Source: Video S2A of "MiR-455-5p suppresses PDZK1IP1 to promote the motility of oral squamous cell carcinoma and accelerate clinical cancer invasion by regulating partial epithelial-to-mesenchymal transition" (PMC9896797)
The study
The authors change the levels of a microRNA, miR-455-5p, and of the gene PDZK1IP1 (protein: MAP17) in human oral cancer cell lines, and test what each does to cell movement, invasion and epithelial-mesenchymal state.

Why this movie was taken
It is the control of a pair; its partner shows SAS cells overexpressing PDZK1IP1. Here SAS oral cancer cells carrying the empty vector are grown in a 2.5D collagen-coated culture and filmed by time-lapse microscopy. It is a single greyscale transmitted-light panel (it looks like phase contrast), with no fluorescent marker. The printed clock runs from about 0 to 17 h 40 min; about 213 distinct images suggest one every 5 min or so. Scale bar 100 µm. The file does not name the cells: the identification rests on file order and duration, so the partner movie or one of the paper's HSC-3 cell movies cannot be fully excluded.

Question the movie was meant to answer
How do these control cells move over time in this culture, singly or in groups, and how far?

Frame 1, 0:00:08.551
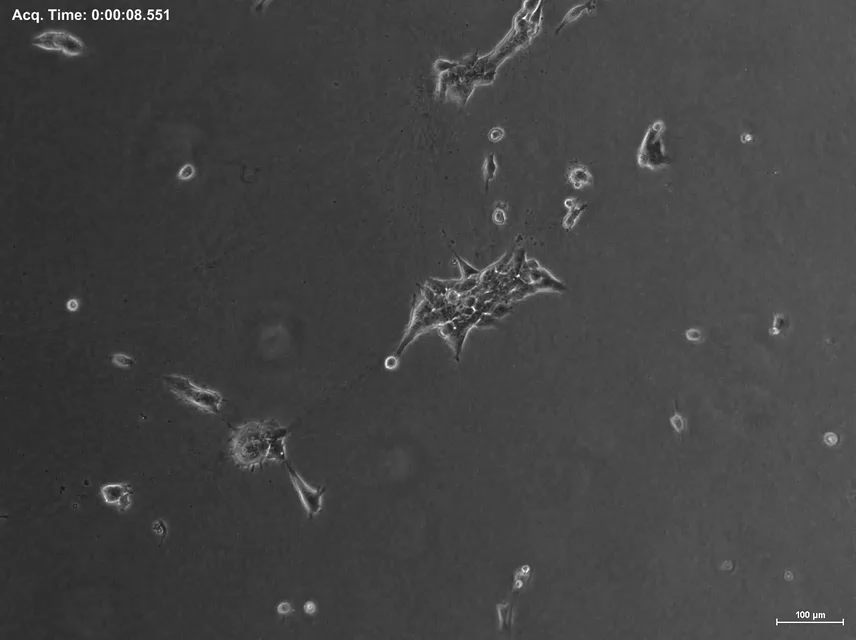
These are probably SAS oral squamous carcinoma cells carrying an empty vector, on a collagen matrix they can grip, pull and remodel. Epithelial cancer cells of this kind usually hold together through cadherin junctions and grip collagen through integrins. Actin pushes the front forward and myosin contracts the body, so whether a cell travels alone or with neighbours depends on the balance between traction and cell-cell adhesion. The partner movie raises PDZK1IP1 (MAP17); this one sets the baseline.

At the start the population is mixed. Many cells already adhere to one another in a compact island about 250 µm long, whose margin is drawn into several pointed corners, as expected where edge cells pull outward while the interior stays packed. A second, elongated group lies above it. Below, a broadly spread cell or small cluster with a spiky fringe contacts a tapered cell, with another elongated cell close by. Scattered single cells are mostly small and rounded, so they are poorly spread, dividing or dying; one frame cannot say which.

A faint line runs between the island's rounded tip cell and the spread group, nearly 200 µm away. It could be collagen aligned by tension, or a trail left by a migrating cell. No movement can be judged yet.

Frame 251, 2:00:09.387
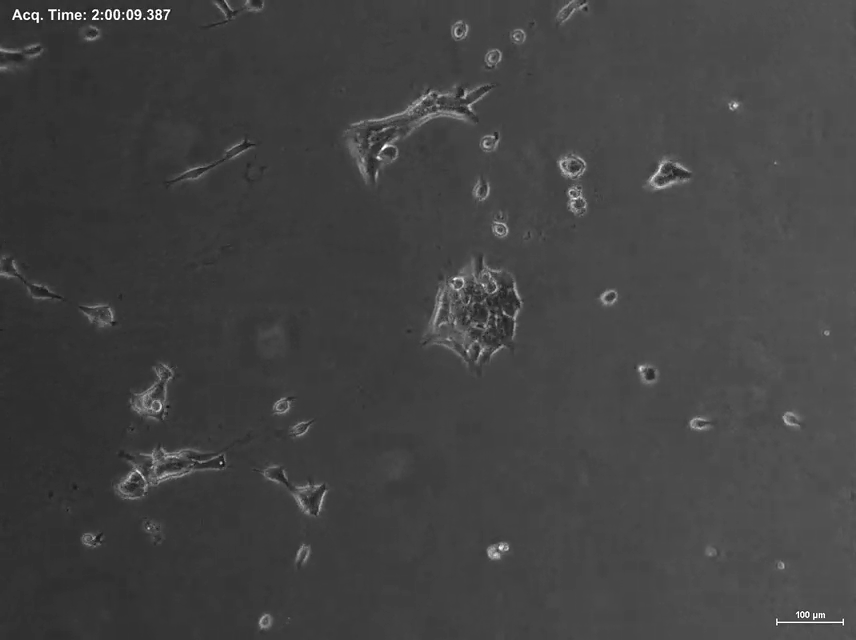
These cells are moving both as groups and singly, and they exchange neighbours within two hours. The upper group travels as one body, shifting roughly 150 µm with a broad fan at its front, so its junctions hold while front cells pull. The large island instead draws in from about 250 to 150 µm across, becoming round with short spikes, probably because myosin tension and cadherin adhesion outweigh its outward traction.

The lower spread cells stretch into a chain, which later breaks at both sides as a newcomer joins its left end; pulling probably outstripped those contacts. The island's rounded tip cell becomes a doublet by 0:40, then elongated, and a spindle cell leaves along the faint line at 2–3 µm/min. A cell from the lower group comes the other way, and they end up close together. The line therefore guides traffic, whether it is aligned collagen or a trail.

Another rounded single cell becomes two linked spindles, probably by division; the tip cell may have divided too. Many other single cells barely move.

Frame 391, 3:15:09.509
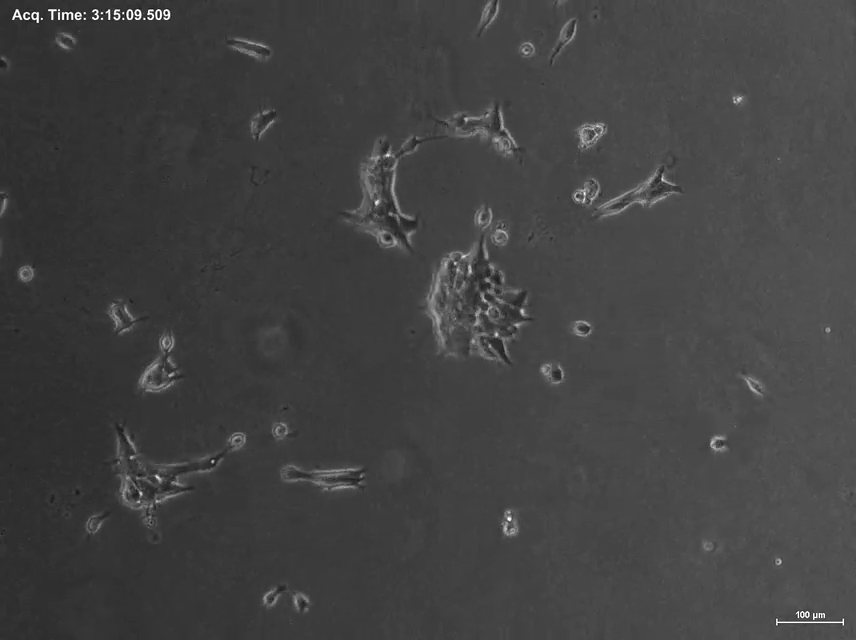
The upper group is now pulled by two ends of its own, so it no longer travels as one body. Its right tip bends down and captures a rounded single cell by 2:15, while the broad end advances about 100 µm toward the island. The cells between stretch into an arc and, by 3:15, a thin strand, so adhesion still holds but is probably near its limit.

The island stops simply drawing in and becomes lopsided. A smooth, spread edge persists on one side; pointed cells push out on the other. A lower-right spike lengthens until about 2:50, then shortens, while an upper one reaches a rounded neighbour. Rounded cells and doublets inside suggest divisions, though loosened cells could look similar.

Elsewhere, two chained cells realign side by side and advance together. Near the old faint line, a small cell moves at about 2 µm/min to the lower group's outstretched arm, so recruitment continues beside tearing.

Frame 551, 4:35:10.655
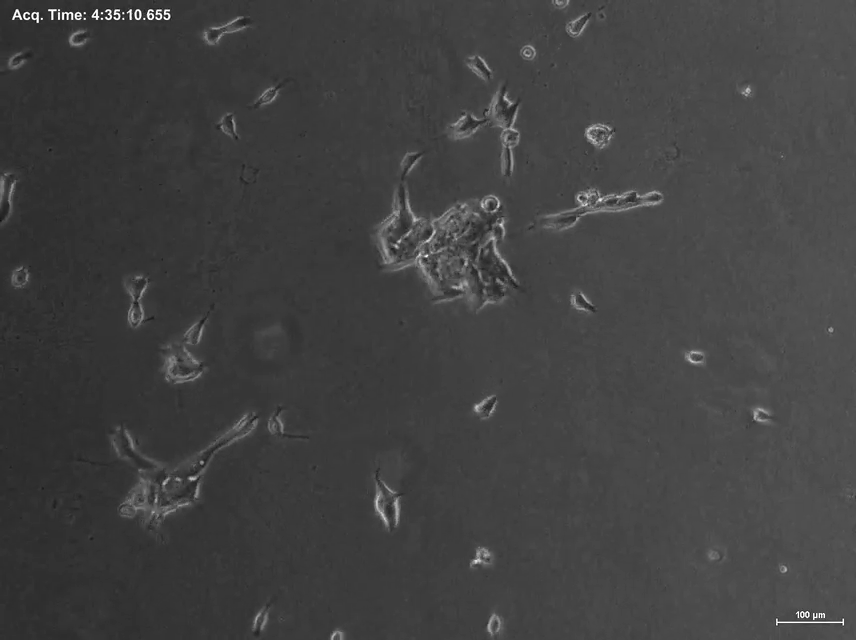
The two largest groups join, and the overstretched one tears. The strand across the upper arc parts by 3:40, so traction at its two ends finally outran adhesion. The broad end, meanwhile, meets the island at about 3:40 and stays attached, probably through new cadherin junctions. Most of the island's roughly 75 µm shift toward the upper group follows this contact, which fits pulling across it, though the island's own crawling could contribute. A distinct boundary remains, so the groups have adhered but not visibly mixed. The other fragment breaks up into elongated cells still loosely linked.

The island's spikes largely retract and its outline keeps reshaping as it gathers in neighbouring rounded cells. The lower group's arm absorbs the small cell it had reached and lengthens, while another cell joins the group's opposite side.

Several single cells now travel at about 1 µm/min, more than earlier. Two on the right pass in opposite directions with about 85 µm between their centres and never touch, so they show no sign of attracting each other at that range.

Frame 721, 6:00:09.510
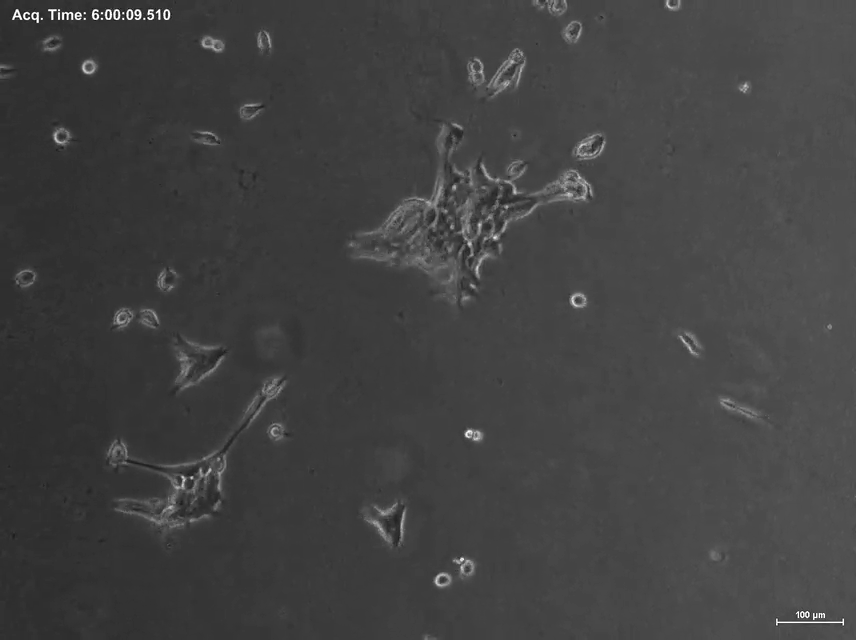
The island is now recruiting neighbours by docking and drawing them in, rather than just drawing itself together. The elongated chain on its right attaches by about 5:15. Its far end had already come about 50 µm inward before contact and moves some 55–60 µm more by 6:00, as its cells bunch at the tip of a short arm. Actomyosin contraction probably shortens the chain, but since nearly half of this preceded docking, the island's pull cannot explain it all. A cell from the loose upper fragment bridges to the island near 5:30, then loses its old partners and stays as an upward arm. Adhesion is thus exchanged, not merely lost. The boundary left by the earlier merger is harder to see by 5:15, so integration is probably advancing, though mixing of cells is unproven.

The lower group's two arms are now thin strands with bulky tip cells, while its body packs together; traction again strains its contacts.

A sharply round cell on the island's upper margin becomes two lobes with a bright plane between them by 4:45, most likely dividing without leaving the group. Several single cells round up and become doublets within roughly 15–45 minutes, and two on the right then elongate. This strongly suggests mitosis, so much of the earlier roundness may have been division rather than poor spreading.

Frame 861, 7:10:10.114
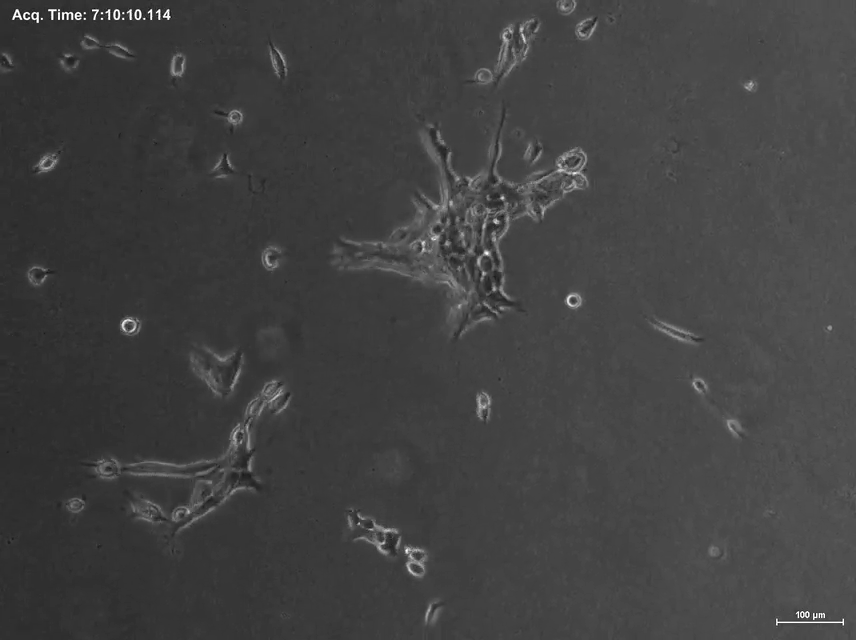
The lower group does not tear at its stretched upper arm; it reinforces it. Cells from the packed body move into the thin strand from about 6:20, and a neighbouring single cell joins the tip by 6:55, so an arm one cell wide becomes a file of several. Shared load across more junctions, and the strand as a track, probably explain this. A lower arm does fail: its tip cell appears to separate by 6:45 and the remainder recoils.

The island keeps recruiting, as an oval cell docks onto its right arm by about 6:35. Yet it also pushes out an upward spike of roughly 100 µm and narrows its broad left edge into an arm, so edge traction is again opposing contraction.

The spread body below resolves into several rounded cells, then a short chain, suggesting a flattened cluster, though division could contribute. A nearby pair approaches it. On the right, two cells separate to about 80 µm along a faint connecting line, perhaps a tether or trail.

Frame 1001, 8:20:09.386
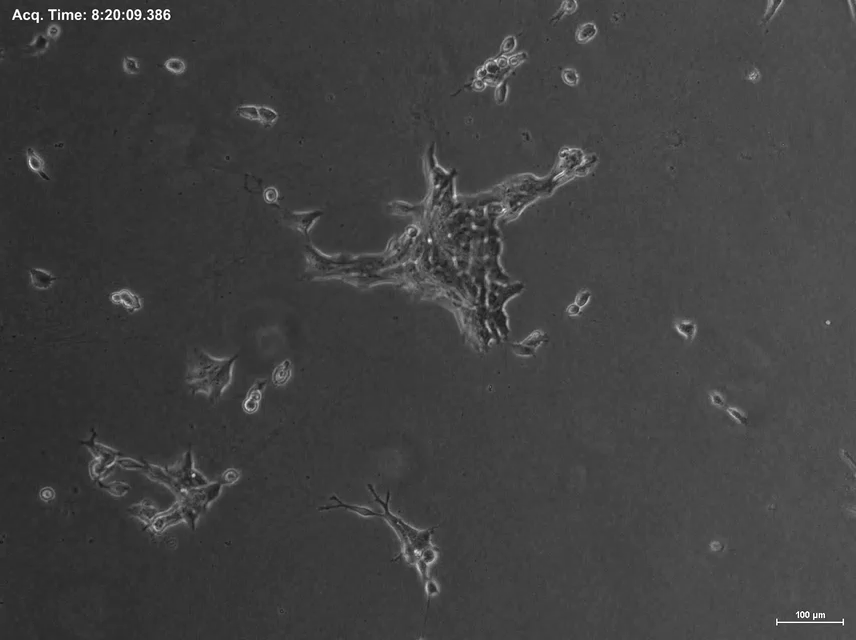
Adhesion here proves reversible: cells leave one group and soon join another. The lower group's upper arm comes apart despite its reinforcement. The two outermost cells round up and separate by 7:25, probably as integrin and cadherin grip weakens, and one then docks back onto the body; two more leave together as a doublet by 7:55, so their mutual contact outlasts their contact with the group. The group's long left strand also parts by 7:25, apart from a fine thread, but its ends appear rejoined by 8:20.

The island's upward spike bridges to the fragment above, detaches from the island by 7:30, and is reeled into that fragment, which compacts. The island meanwhile captures a rounded cell on its left arm, and a doublet reaches its lower end. The lower chain gains a doublet and extends forked protrusions.

The two separated right-hand cells reunite by 7:55, favouring a tether or shared track. Two upper-left singles pair by encounter, so not every doublet means mitosis, although a rounded cell beside the island becomes one without a visible partner arriving.

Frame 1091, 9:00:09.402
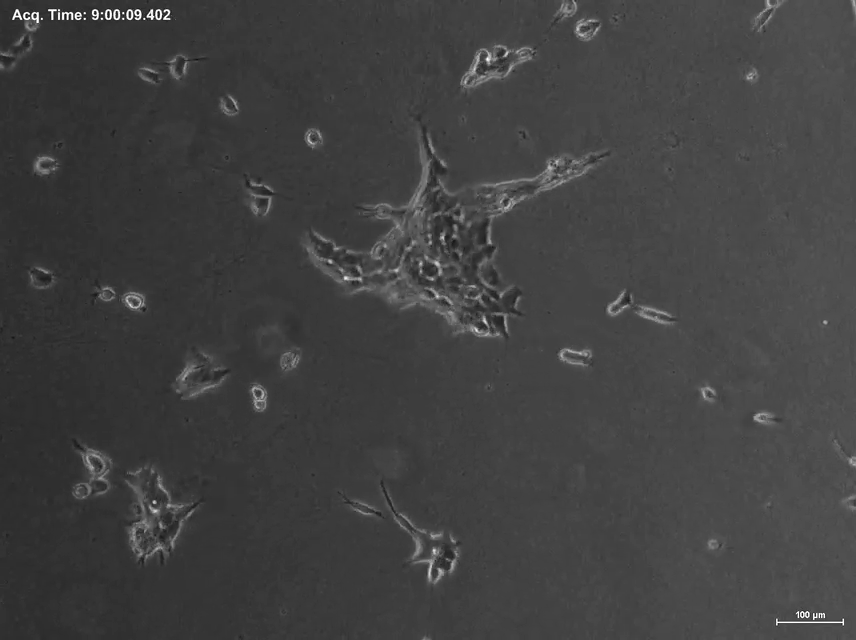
Cells are now leaving groups and pairs more readily than joining them, while the groups themselves draw together. The triangular cell at the island's left arm lets go by about 8:35 and pairs with a nearby rounded cell, and the arm shortens and thickens, probably as myosin tension is freed from that anchor. The doublet that had reached the island's lower end never docks; it crawls away at nearly 2 µm/min. Yet the upward arm lengthens and the right arm straightens, so edge traction persists.

The lower group's repaired strand parts again by about 8:50, leaving a small outer cluster near a single cell, so that rejoining was weak. The lower chain's body compacts, and one forked branch ends as a separate spindle cell.

A paired upper-left couple splits by 8:40 and ends roughly 140 µm apart, perhaps by contact repulsion or simply weak adhesion. Elsewhere, a doublet and a single cell converge end to end. Rounded profiles sharpening inside the island may be mitoses, but no division is resolved.

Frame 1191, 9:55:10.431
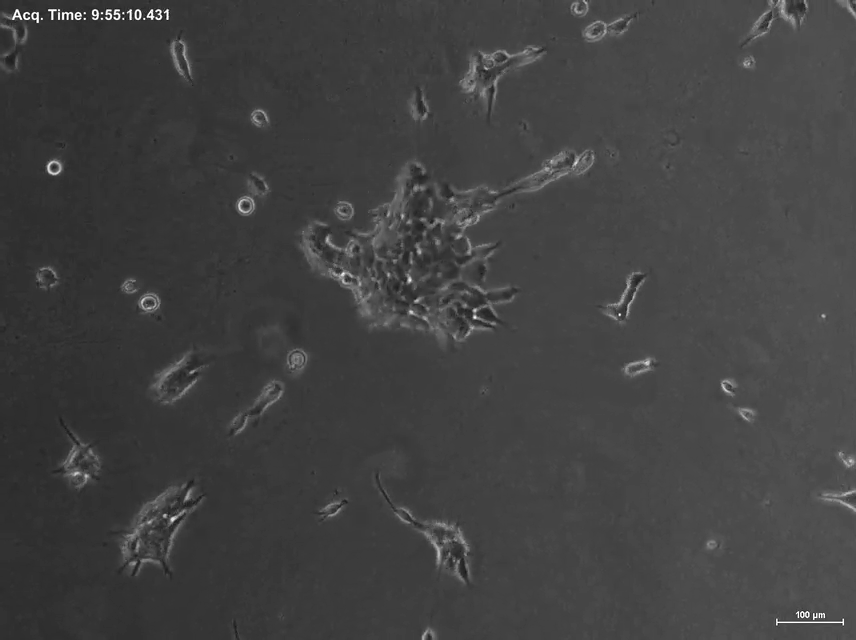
The island loses its upward arm, and with it the cell at the tip. The arm's neck thins to a strand by 9:45, then parts by 9:50: the tip cell stays out alone while the stub recoils and thickens, as expected when traction exceeds adhesion and stored myosin tension is released. The right arm is also thinning at its neck, yet fresh spikes fan from the lower right margin, so edge cells keep pulling. A single cell travels about 120 µm toward the upper left margin, at roughly 2 µm/min, but has not clearly docked.

Deep inside the island, a sharply round cell splits into two between 9:10 and 9:15, and both products lose their round outline among their neighbours by about 9:45, most likely a division within the packed body. Two upper-left single cells also become sharply round by 9:35 and 9:45, probably entering mitosis, though neither divides yet. Roundness alone is weak evidence: the spindle cell beside the lower chain rounds by 9:10 and respreads by 9:45 without visible division.

Elsewhere, contact is rebuilt. The small outer cluster compacts near the lower group, which spreads again, a rounded doublet stretches to about 100 µm, and the right-hand pair becomes one elongated unit.

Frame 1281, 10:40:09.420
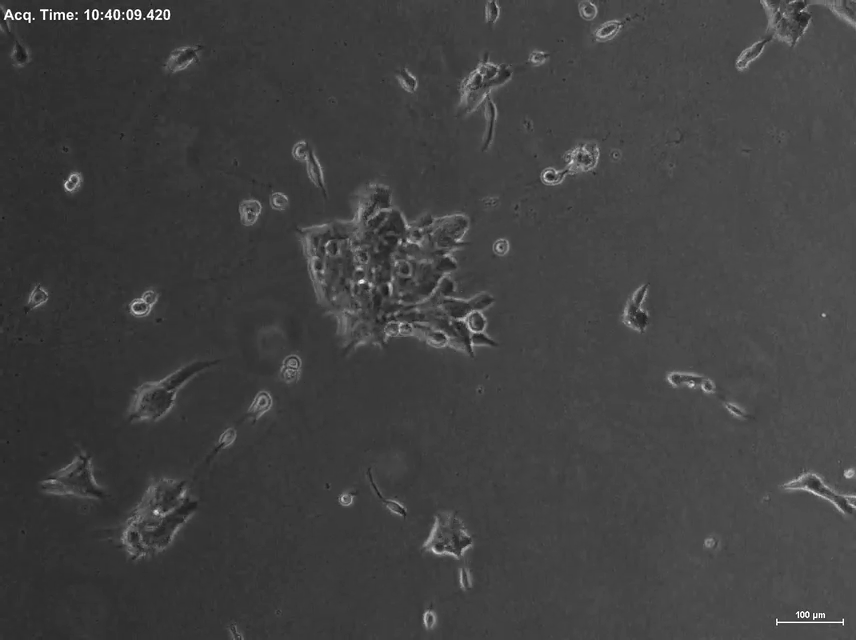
The island now loses its right arm, undoing the recruitment that built it. The neck thins to a spindle cell and parts between 10:20 and 10:30. The freed cells bunch into a small cluster with a rounded companion, while the stub recoils into a blunt lobe, as expected when stored tension is released. A right-margin cell also appears to come free by 10:10. Yet the island's left arm broadens into a straight, anchored edge, so only the overstretched contacts fail.

The traveller near its upper left elongates, touches or nearly touches the margin, then retreats and pairs with a rounded single.

The two cells noted as sharply round become multi-lobed by about 10:15, strengthening the case for mitosis; the one beside a neighbour is less certain because a cell could have joined.

Separation dominates elsewhere: the lower chain sheds its arm cell and a lower branch, and the stretched doublet splits. On the right, however, three cells converge into a line at up to about 1.5 µm/min.

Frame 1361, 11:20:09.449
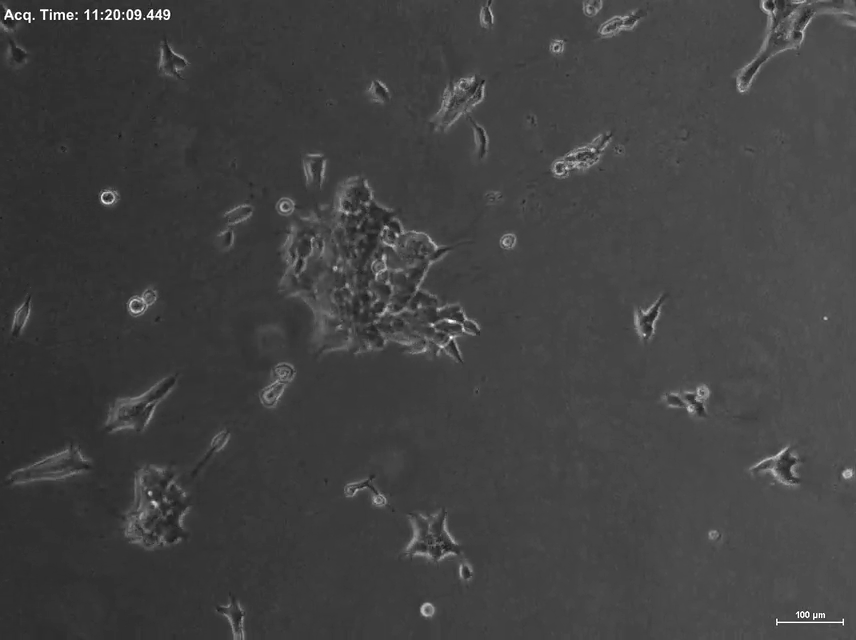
Division now shows more clearly, and new cells can stay within the group or separate. At the island's lower right corner, a sharply rounded cell becomes two-lobed by 10:50 and two adjoining cells by 11:00. On the margin beside it, a second rounded cell splits cleanly in two by 10:55. All then flatten among the edge fingers, so this is most likely mitosis without loss of adhesion. Outside the upper left margin, the lobed body elongates by about 11:05 and resolves into two separate spindles by 11:20, as daughters respreading would.

The island shifts roughly 30 µm to the left, mostly after 10:50. Its straight left edge breaks into spread, irregular protrusions, so that anchorage was temporary. On the right, the recoiled lobe draws in but grows a new spike, and the spiky margin below becomes a smooth concave edge, probably under actomyosin tension between two anchored corners.

Elsewhere, contact is regained: the right-hand line bunches into a compact cluster, the freed right-arm cells stretch out together, and two stragglers near the lower group pair by 11:00.

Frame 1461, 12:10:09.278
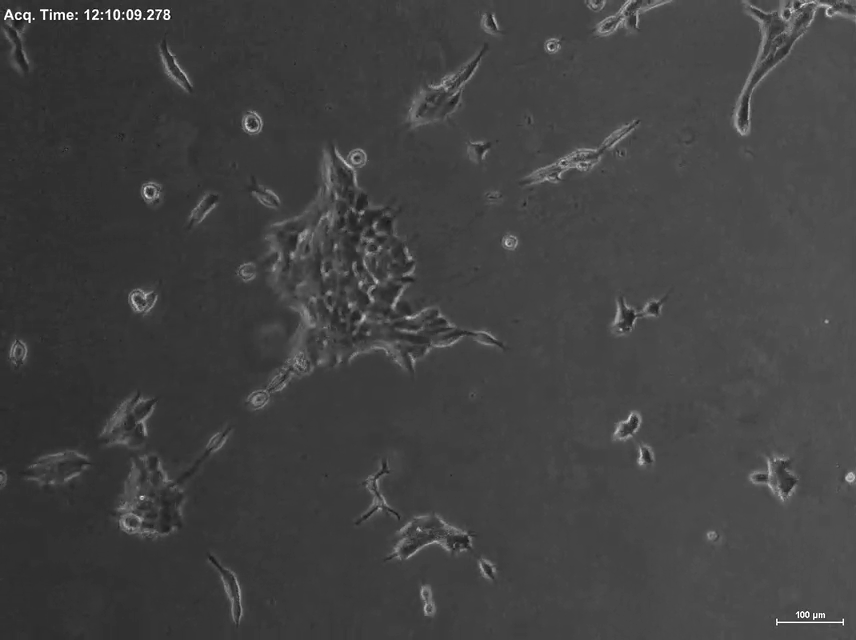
The island recruits again at its corners while pulling outward. Its lower-left corner reaches the neighbouring doublet by about 11:35; the contact thickens into a short file of cells, probably through new cadherin junctions. The upper lobe sharpens into a spike that meets an incoming rounded single cell, which has travelled about 100 µm at roughly 2 µm/min. The right-hand spike retracts, while the lower right fingers draw into one arm with a stretched tip cell, so traction there is being concentrated on few junctions.

Below the lower chain, a rounded single becomes two-lobed between 11:20 and 11:25 with no partner arriving, and stays a doublet: division in an isolated cell, matching that seen within the island. The two probable daughters outside the island's upper left part to over 100 µm.

Elsewhere, the freed right-arm cells lengthen from about 100 to 200 µm without breaking, but the right-hand cluster splits into two by 12:00, so its compaction did not mean stable adhesion.

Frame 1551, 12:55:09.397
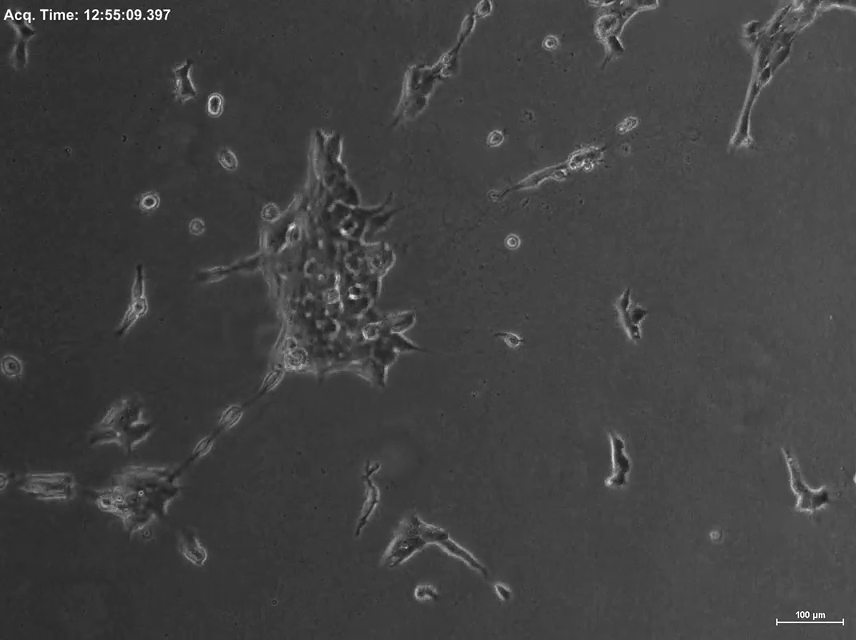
The island and the lower group, separate since the start, are now joined through single-file cells. The two facing strands close their gap by about 12:30 and remain continuous for roughly 200 µm, with spindle cells strung end to end. New cadherin contacts probably carry the tension, but this is a bridge, not a merger.

The island's lower right arm gives way, as its narrow neck suggested. Its tip cell separates by 12:15–12:20, rounds up by 12:30 and is respreading by 12:55, while the stub recoils into spiky fingers, consistent with released tension.

Incoming singles integrate. The one at the upper spike flattens against it by 12:45, and another docks on the left margin, where a roughly 100 µm arm then appears, perhaps from that cell. Nearby, a spindle resolves into two rounded bodies within ten minutes, by division or by two aligned cells letting go; one travels about 70 µm to the island's shoulder.

Elsewhere, a right-hand pair fuses into one elongated unit, while the stretched, freed right-arm group sheds its outer cell.

